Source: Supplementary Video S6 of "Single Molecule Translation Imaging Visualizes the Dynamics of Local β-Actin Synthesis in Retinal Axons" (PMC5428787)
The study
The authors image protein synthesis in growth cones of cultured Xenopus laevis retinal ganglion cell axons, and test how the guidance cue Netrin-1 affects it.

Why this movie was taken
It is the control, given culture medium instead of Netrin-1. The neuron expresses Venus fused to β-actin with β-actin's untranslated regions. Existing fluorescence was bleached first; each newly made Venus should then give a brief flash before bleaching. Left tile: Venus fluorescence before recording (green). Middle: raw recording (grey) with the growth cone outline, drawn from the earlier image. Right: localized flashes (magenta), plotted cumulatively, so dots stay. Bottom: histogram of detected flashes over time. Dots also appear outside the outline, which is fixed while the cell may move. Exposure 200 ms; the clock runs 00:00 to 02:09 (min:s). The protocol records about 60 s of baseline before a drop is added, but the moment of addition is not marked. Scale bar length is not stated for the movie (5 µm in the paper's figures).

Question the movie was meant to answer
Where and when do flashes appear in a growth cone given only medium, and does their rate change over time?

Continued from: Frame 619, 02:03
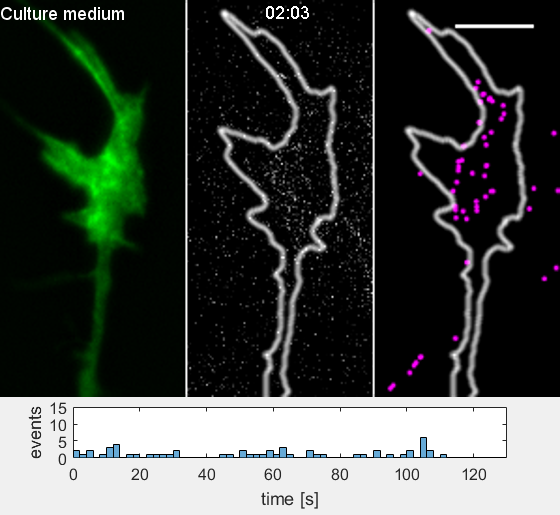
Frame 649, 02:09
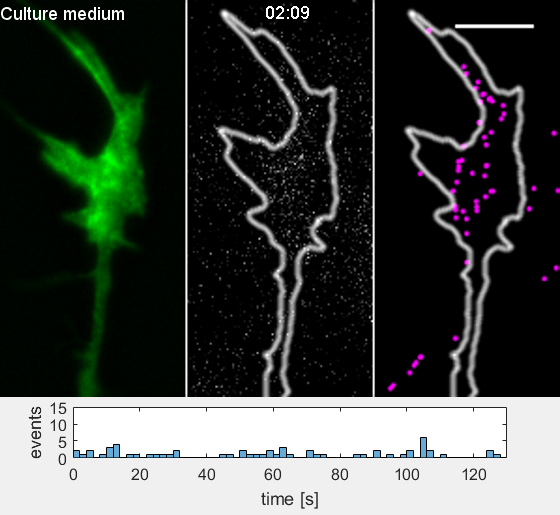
The growth cone lights up Venus-β-actin again after about 13 s of silence, so the lull was not a permanent shutdown. Three flashes in about 6 s return it briefly to the baseline pace. The first, by 02:04, and the third, by 02:07, lie on the inner side of the longer extension, less than a tenth of the scale bar apart. The first has a small, sharp raw spot that is gone within half a second, as if one Venus bleached; the third has none. Local synthesis or capture of actin made elsewhere could place them there, or one molecule may have been counted twice. The second, by 02:05, lies where the body narrows toward the shaft, with a weaker spot.

Over the movie, roughly 26 events at the cell in the first 58 s are followed by about 20 in the next 71 s. Medium therefore brings no visible rise; the modest decline could reflect repeat counts, dwindling recovery of old Venus or chance. Flashes in the body follow the stored Venus, but the root of the longer extension holds about 11 of 42 flashes inside the outline where stored Venus would predict four. The shaft interior ends with none, though it would be expected to show only about three.

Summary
A retinal ganglion cell growth cone needs actin at its moving edges, and in Xenopus retinal axons local β-actin mRNA is known to supply some of it. Here the stored Venus-β-actin was bleached, so each later flash should report a Venus that matured after translation, minutes earlier in most cases. Without Netrin-1, the cell lit up single molecules sparsely: thirteen events by 00:15, including probable repeats, then about one every 2–3 s. Compact spots vanished within about a second, as bleaching predicts (00:04, 00:22, 00:54, 01:24, 01:45, 02:04); one blinked in place at 00:49–00:51. Silences of about 14 s and 13 s came at 00:31–00:45 and 01:51–02:04, and each ended with flashes resuming. Flashes gathered in the body and at the root of the longer extension. The shaft interior showed none, but few were expected there. The whole field flared at 00:08 and its background took tens of seconds to settle; the study's other recordings flare at about the same time, so this was probably a manipulation and not synthesis. The tallest histogram bin, near 01:45, came mostly from one moving clump beside the shaft, counted five times in under a second. Faint residual signal persisted in the body to the end.

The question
Partly answered. The growth cone flashes throughout the recording, mainly in its body and the root and inner margin of the longer extension; the cumulative maps at 00:58 and 02:09 show this. Roughly 26 events at the cell in the first 58 s and 20 in the next 71 s (about 0.45 then 0.28 per second) give no sign of a rise after medium, only a modest decline. If the drop was instead added at the 00:08 flare, five events precede it and about 42 follow over 120 s, again without a sustained rise. Repeat counts, recovery of old Venus, false detections and chance could produce the decline. Flash dots are about eight times denser at the cell than over bare substrate, so most belong to it. They are not all proven translation: the puromycin-treated growth cone in this study's other recording still shows a similar number of dots at the cell. One cell cannot establish the rate.

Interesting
First, flashes recur in and beside the notch by the small basal protrusion (00:10–00:11, 00:18, 01:03). This could be a translation site or an actin-rich trap; stored Venus was high at some of these points but low at others. I am moderately sure of the recurrence, unsure of the cause. In vivo, new Venus-β-actin gathers in hotspots at axon branch points, whereas cultured growth cones show a broader pattern (PMC5563073). Imaging β-actin mRNA there and blocking translation would separate these.

Second, the longer extension's root holds about 11 of the 42 flashes inside the outline, where stored Venus predicts about four, while the shorter extension has at most one on its edge where five are predicted. Cytoplasmic volume alone therefore explains this poorly. Local supply or capture of actin might favour one branch, though repeat counts inflate the number. Confidence is moderate. Track which branch survives across many cells.

Third, the two silences could mean episodic synthesis, but irregular maturation or missed detections are likelier. Confidence in bursting is low. Compare intervals with a random model over longer recordings, then image translation directly with a nascent-peptide reporter such as SunTag, which avoids chromophore delay.

